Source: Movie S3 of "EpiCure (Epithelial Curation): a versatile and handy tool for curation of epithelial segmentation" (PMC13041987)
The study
The authors present a napari plugin for checking and hand-correcting cell segmentation and tracking in 2D movies of epithelia, and test how correction affects measurements made from such movies.

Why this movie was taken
It shows cell events and fates in one Drosophila pupal notum, a single-layer epithelium. Cell contours are marked by E-Cad::GFP (grey; local z-projection). The same movie is shown twice: left, "Uncorrected" (automatic EpySeg segmentation, tracked); right, "Corrected" (after manual curation). Colours are analysis overlays, not fluorescence: blue, cells classed as going to divide later; red (looks orange), cells classed as going to extrude; green, cells classed as sensory organs. Uncoloured cells are in none of these groups. Small round blue dots are probably division event marks, but the caption does not say. The caption gives 20 to 32 h after pupal formation; the printed clock runs from 0.00 to 14.16 h, which does not quite match. Scale bar 30 µm.

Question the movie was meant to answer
How do the detected divisions, extrusions and sensory organs compare, in place and time, between uncorrected and corrected segmentation?

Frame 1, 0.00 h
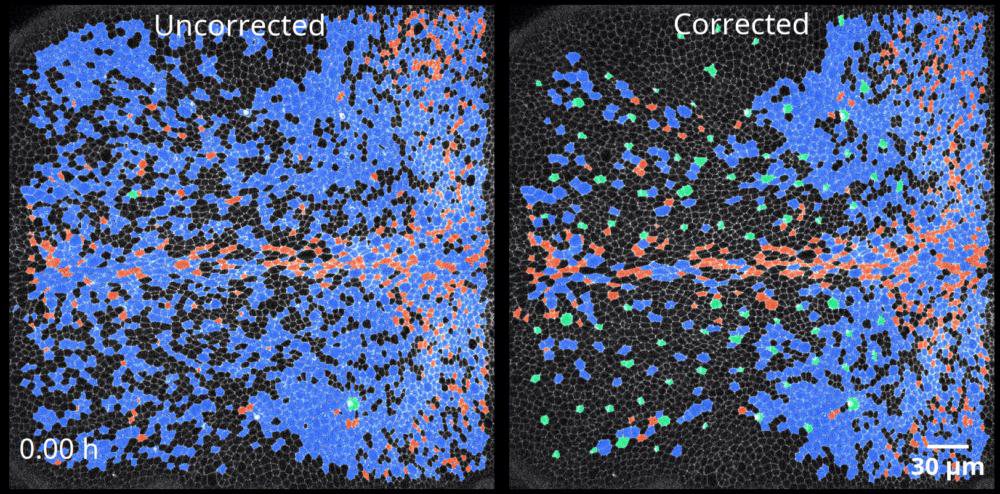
The pupal notum is a single-layer epithelium that will become the fly's dorsal thorax, its cells held together at their apices by belts of E-Cadherin, which outline each cell here. Divisions add cells, while extrusion removes them as neighbours close over a shrinking apex; in earlier work on this tissue, many extrusions required caspase activation and clustered at the midline. Sensory organ precursors, spaced by Notch-mediated lateral inhibition, divide asymmetrically to build bristles. The movie asks where and when these fates occur, and how tracking errors distort the answer.

No fate has yet played out: each cell is labelled by what its track does later. In the corrected map, cells bound to extrude line the midline, many stretched along it, and mix with dividing cells in the small-celled, crowded end, probably posterior. Future dividers fill two flanking domains, roughly mirrored across the midline, and are sparse elsewhere, so proliferation is regionally patterned. Sensory organ cells sit singly, in loose rows, as lateral inhibition would predict.

The uncorrected map keeps the midline extrusion band but scatters dividers through the largely non-dividing region and recognises very few sensory organs. Since the tissue is identical, these extra divisions are probably segmentation or tracking errors.

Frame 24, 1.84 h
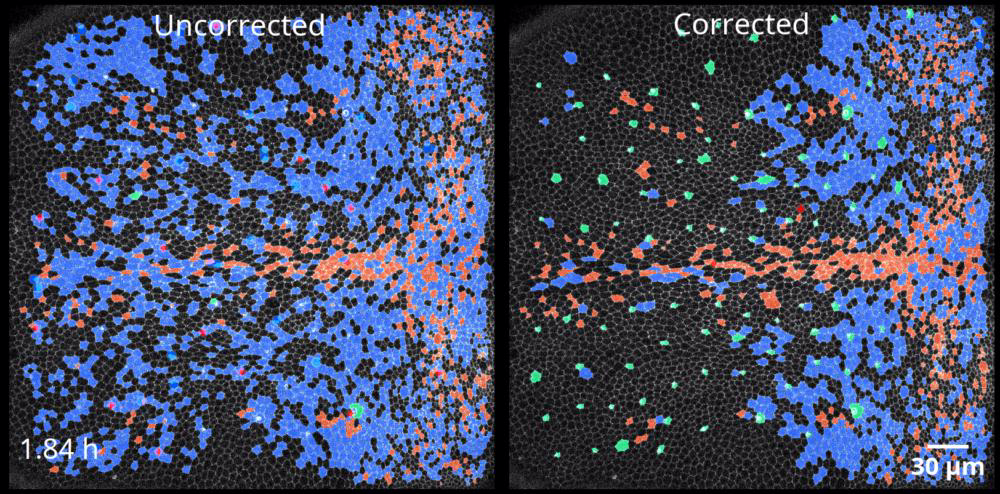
The notum is finishing a round of division in some regions while others still wait. In the corrected map, most scattered future dividers in the sparse half, probably anterior, lose that label within about 1.5 h. Those left lie on the midline or singly off it. Division marks then become much rarer, and the two flanking domains thin but keep many future dividers, which suggests regionally timed cell-cycle control. A track ends at mitosis, so the mostly unlabelled daughters are probably leaving the cell cycle.

The sensory lineages are dividing too. One by one, many organ cells round up to about twice their apical area for a few minutes, then shrink, as mitotic cells do, and the typical labelled organ apex falls by about a third. These are probably the later asymmetric divisions of the bristle lineage. Many of the future dividers left off the anterior midline touch an organ, so some may be sister cells of that lineage.

Division and loss are probably linked by lineage: near the midline's posterior end and in the crowded zone, future dividers give way to doomed cells, perhaps their daughters. Small doomed groups also appear beside a large sensory organ on each side. Only about fifty probable extrusion marks appear, mostly anterior or midline.

The uncorrected map still predicts divisions throughout the anterior half, strengthening the case for tracking errors.

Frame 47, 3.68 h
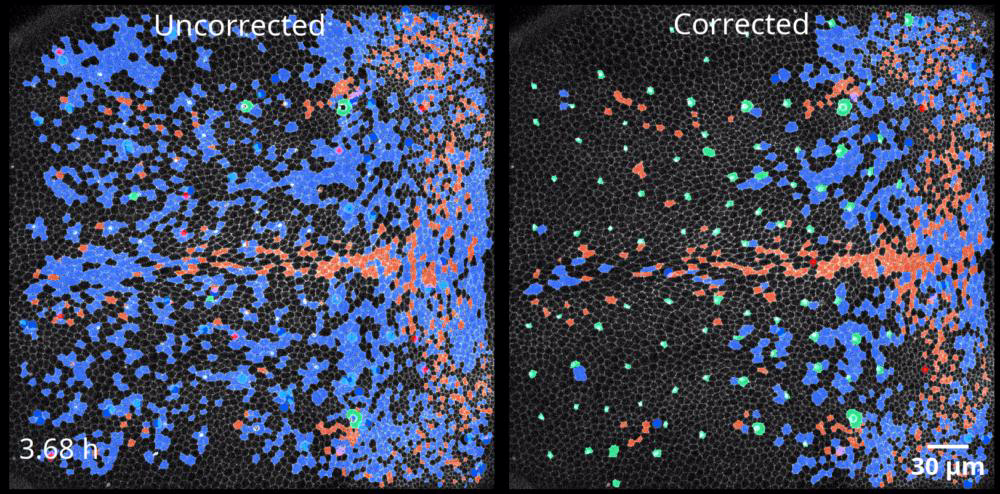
The notum's flanking domains resume dividing after a lull. In the corrected map, probable division marks fall to about a quarter of their opening rate near 2 h, then double by about 3.5 h, so this looks like a second, looser wave and not a steady run-down. The two broad sheets of future dividers break into islands on both sides of the midline, and small unlabelled cells fill the gaps, probably daughters leaving the cell cycle. Marks come singly or in small clusters, so mitoses are patterned by region but not tightly synchronised. A mostly post-mitotic strip now separates the islands from the crowded posterior zone.

Extrusion is still much rarer than division, about seventy probable marks against more than two hundred. They fall about equally along the midline and in the posterior zone throughout, and the midline band stays largely intact. Near its posterior end, doomed cells further replace dividers, consistent with division preceding loss.

A few more organ cells round up and shrink. Typical organ apices reach their smallest near 2.5 h and then begin to enlarge, the large organs most. Several of these now look like rings, probably the socket cell wrapping the shaft cell. The uncorrected map picks up a few of these but misses most smaller organs and still predicts many anterior divisions.

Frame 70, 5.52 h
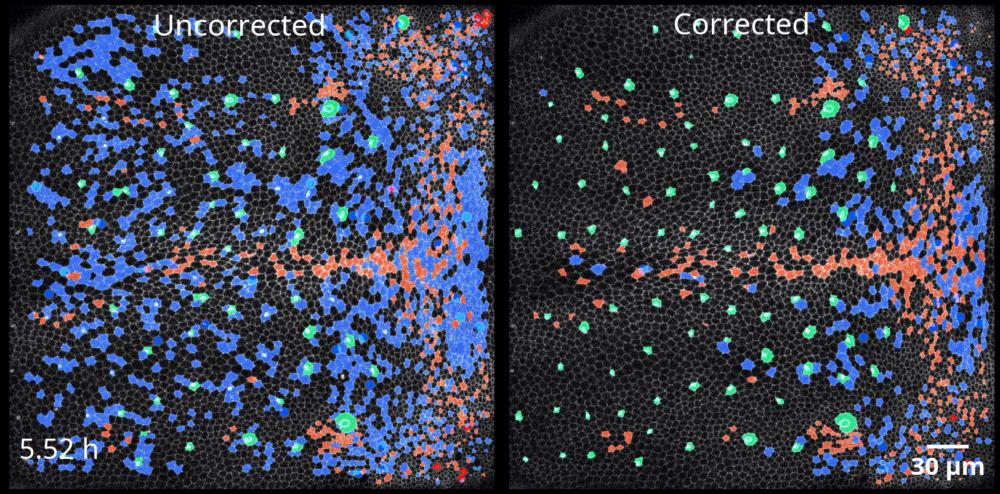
The notum's flanking domains are in the middle of their second wave of division, which peaks in this interval. In the corrected map, probable division marks are most frequent at about 4 to 5 h, and the dividing islands shrink to scattered cells and small groups on both sides of the midline, with unlabelled, probably post-mitotic, cells around them. Most remaining future dividers lie posteriorly, many behind a transverse band of doomed cells.

Extrusion speeds up and moves posteriorly: of roughly 120 probable marks, about three quarters lie in the posterior zone, including a new group at its two lateral corners. Earlier work found effector caspase activity rising late in the posterior notum, at about 24 h after pupal formation (PMC13687027), which could explain this timing. The midline band's anterior part breaks into smaller clusters, but its posterior part stays continuous. At 5.52 h the uncorrected map shows a burst of corner marks that the corrected map lacks, probably edge errors, although over the interval both maps score extrusions there.

Sensory organs persist in spaced rows and drift anteriorly with the sheet, by about 10 µm. Their sudden tissue-wide appearance in the uncorrected map, mostly between 4.5 and 4.8 h, is probably a tracking effect, because the corrected map already showed them; no wave of specification is needed. Anterior divisions remain overpredicted.

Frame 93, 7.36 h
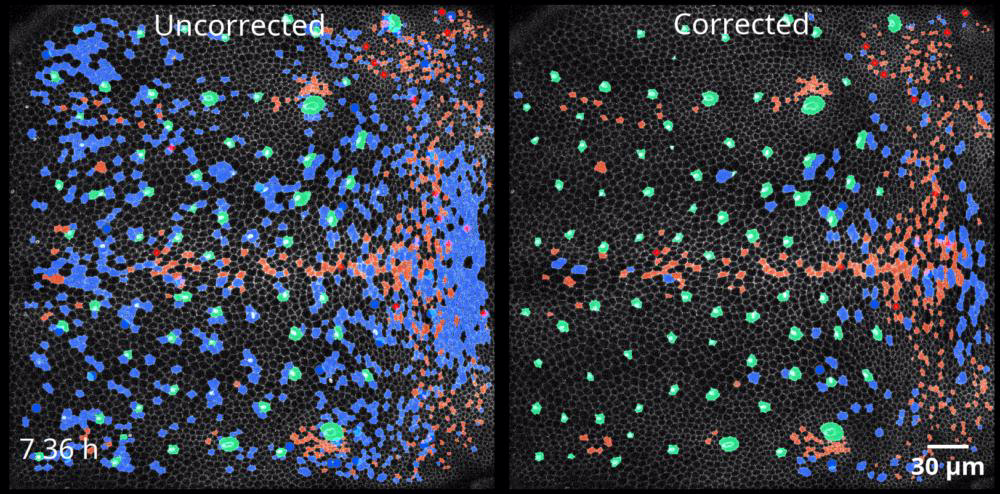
The notum is shifting from division towards cell loss. In the corrected map, the flanking domains keep only scattered future dividers and a few clusters. Most others form a patch at the posterior midline, where cells are stretched across the midline, probably under tension or still flowing into view. Probable division marks fall to roughly 200 while extrusion marks rise to roughly 170, so the two rates nearly balance.

Extrusion is now overwhelmingly posterior: about nine in ten marks of this interval lie in the posterior zone, mostly in its lateral parts. Ten are visible at 7.36 h, five of them at one posterior-lateral corner and a few on the midline. The posterior midline band has thinned into a broken chain, consistent with continued loss, although tissue flow may also spread it. More than half of the doomed cells remain.

Small sensory organs keep enlarging apically, by about 40 per cent here, probably as shaft and socket cells grow.

The two maps largely agree on the extrusions at 7.36 h and now on most organs, but not on divisions. Between about 6.4 and 6.7 h the uncorrected map clusters division marks in one flanking patch around unrecognised organs, mostly unmatched in the corrected map, probably split or swapped tracks.

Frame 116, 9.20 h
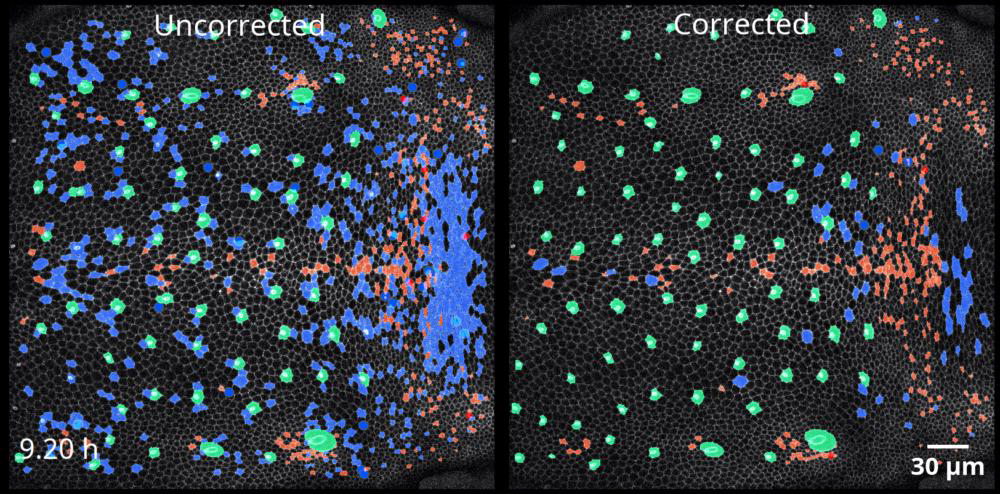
The notum now loses cells faster than it adds them across most of the sheet. In the corrected map, most of the dividers left in the flanking domains and among the doomed posterior cells drop out, leaving scattered cells and a posterior strip. Cells in that strip are strikingly elongated across the midline, probably because the tissue is being pulled sideways. Stretch may favour their late divisions, but the movie does not test that.

The anterior midline band thins from clusters to scattered cells, with few probable extrusion marks at any one time, so loss is spread over hours. The posterior midline keeps a dense doomed group, which suggests later timing there. By 9.20 h, marks also appear in the doomed groups beside the two large sensory organs, most of whose cells remain. Crowding by these large organs could contribute, but earlier fate differences are equally possible.

The uncorrected map still fills the posterior strip and much of the anterior with predicted dividers, far beyond the corrected count.

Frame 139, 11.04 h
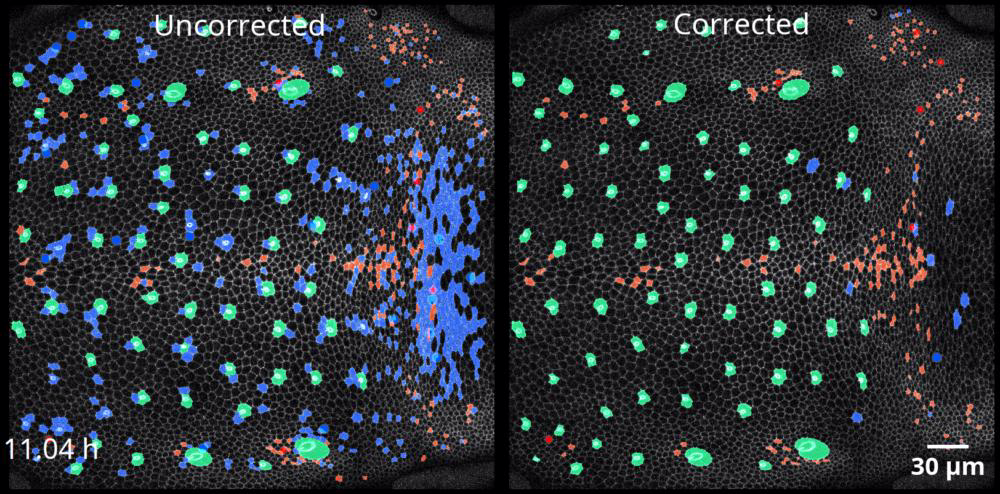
The notum has almost stopped dividing, while extrusion continues. In the corrected map, most of the stretched dividers at the posterior midline drop out over about an hour, leaving a handful there and only isolated cells elsewhere, so the last regional round is nearly over.

Loss is uneven among doomed cells. The lateral arms of the posterior transverse band thin to near single file and the groups beside the large sensory organs shrink, while a dense posterior-midline cluster persists. One doomed cell in the anterior lateral sheet keeps its apex until about 10.2 h, then loses about half of it in the next 50 min as neighbours close in. In earlier work on this tissue's midline, such constriction began when caspases dismantled apical microtubules, and an actomyosin cable formed only near the end (PMC9233712). The E-Cadherin outlines cannot show whether that happens here.

The sheet, with its sensory organs, keeps drifting anteriorly. Some cells that the uncorrected map calls dividers are ring-shaped sensory organs in the corrected map; the organ's nested junctions are probably read as split cells. This explains part of the anterior overprediction, alongside other tracking errors.

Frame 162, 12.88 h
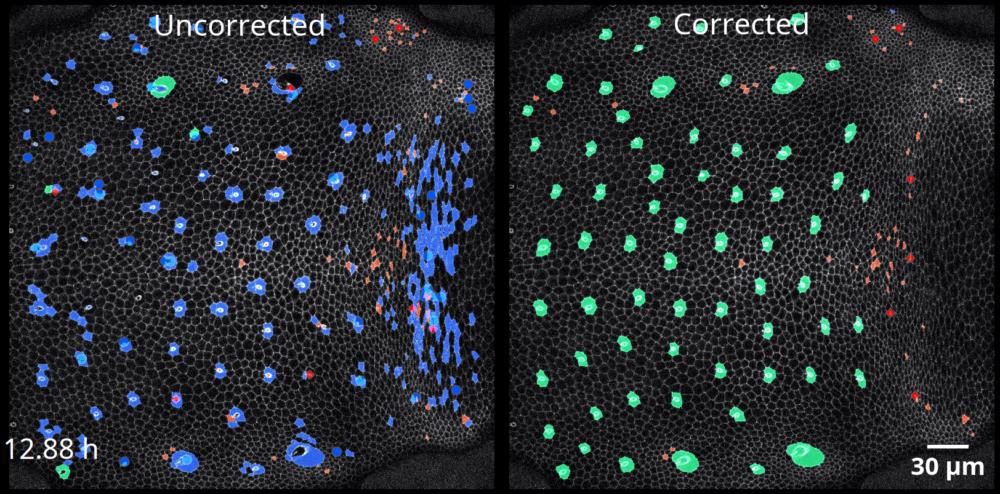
The notum has almost stopped dividing within the filmed period and is clearing its remaining doomed cells. In the corrected map about ten probable division marks appear, nearly all before 12 h. The only divider left, at the posterior midline, shortens, rounds slightly and is gone after a division mark at 12.80 h. Neighbouring strip cells stay stretched across the midline, so stretch alone does not keep them dividing.

Extrusion removes cells from every doomed group. The anterior midline is nearly empty, the posterior-midline cluster thins to a small group, and the transverse arms become widely spaced single cells. Marks remain few at any moment and no gaps open, so neighbours probably close each site as its cell leaves. Labels only cover fates reached before filming ends, so late thinning does not prove that loss is ending.

The large paired sensory organs move apart by roughly 10 µm, consistent with sideways pull. Sensory organs persist in the corrected map. In the uncorrected map most switch to "dividers" within minutes at about 11.2 h and nearly all by 11.5 h, far too synchronously for real fate changes, so this is probably broken tracking.

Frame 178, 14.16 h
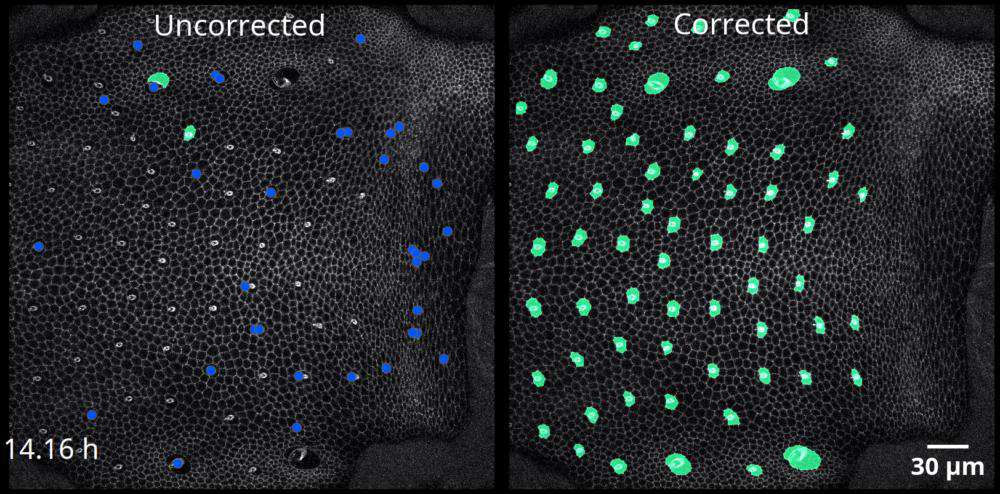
The notum loses its last cells classed as extruding, while its sensory organs persist. In the corrected map, the posterior-midline group shrinks from about fifteen cells to four by 13.76 h. Those four are still present, with very small apices, at 13.92 h, and marks at 14.00 and 14.08 h account for the last of them. The groups beside the large organs and the transverse arms also empty. Probable extrusion marks come one to a few at a time, and the E-Cadherin network stays continuous, so neighbours probably close each site. The final absence of labels partly reflects the end of filming, since later extrusions cannot be scored.

Division is down to one mark, at the posterior edge at 13.76 h.

The uncorrected strip dividers vanish mostly after 13.5 h, yet the cells remain stretched and the corrected map shows no matching burst. Those calls, including the roughly thirty final marks, are probably tracking errors. Ring-shaped junctions still show the organs that the uncorrected map has nearly all lost.

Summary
The pupal notum remodels as a continuous sheet: divisions add cells, extrusions remove them, and sensory organs keep their places among their neighbours. In the corrected map, division comes in two waves. Most scattered anterior dividers finish by about 1.8 h, division then slows near 2 h, and a second wave in the flanking domains and posterior zone peaks at about 4 to 5 h and is nearly spent by 7.4 h. Stretched posterior-midline cells divide last, mostly by 11 h, with isolated events afterwards. Some dividers are replaced by doomed cells, probably their daughters, so division and loss seem partly linked by lineage.

Extrusion more than triples in rate, from about 50 probable marks in the first 1.84 h to nearly 190 between 7.4 and 9.2 h, and overtakes division at about 7.4 h. It starts mostly on the midline and anteriorly, then moves posteriorly, in line with late posterior caspase activity in other work (PMC13687027). The anterior midline empties before the posterior midline, which clears by 14.16 h. The E-Cadherin network stays continuous, so neighbours probably close each site. Sensory organ cells first round up and shrink, probably through lineage divisions, then enlarge apically about fourfold or more and drift anteriorly with the sheet; several leave through the anterior edge of the view. Fate labels must run out as filming ends, so their disappearance does not show that either process stopped.

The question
The movie answers in pattern and, by counting marks, roughly in number. Extrusions agree best: about 950 marks after correction against 1,050 before, in the same midline, posterior and organ-side groups. About 70 per cent of the corrected marks have a close uncorrected match in place and time, so individual events agree less well than the totals. Divisions agree worst: about 1,270 after correction against 3,500 or more before. The uncorrected map finds about 70 per cent of the corrected divisions, but only about a quarter of its calls match one. Its extra calls fill the anterior from 0.00 h and keep a dense posterior strip at 11.04 h, hiding the two waves and the regional sequence. Sensory organs are mostly missed at 0.00 and 3.68 h, largely matched at 7.36 and 11.04 h, and nearly all lost from about 11.5 h although their ring-shaped junctions remain. Overlapping marks make these counts approximate. The corrected map is the reference here, not independent proof, and this is one animal.

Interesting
1. Doomed cells cluster beside a large sensory organ on each side (1.84 to 11.04 h), probably a dorsocentral bristle organ, and most of their extrusions come late, after about 7.5 h. Organ growth could crowd them, or they could share an earlier fate. The pairing is clear; the cause is uncertain. Ablate the organ precursor, or block caspases locally, and score extrusion.

2. Posterior-midline cells are stretched across the midline and divide late. Stretch could delay or promote division, or simply coincide with regional timing; many stay stretched without dividing. I am confident of the shape, not the link. Measure recoil after laser cuts, release the tension and follow a cell-cycle reporter.

3. Some doomed cells appear where dividers were, near the posterior midline (1.84 to 3.68 h). Recent division could leave small daughters prone to lose out. I am moderately sure of the sequence, less of causation. Trace corrected lineages, compare sister fates and apical areas, then block division with *string* RNAi and count extrusions.

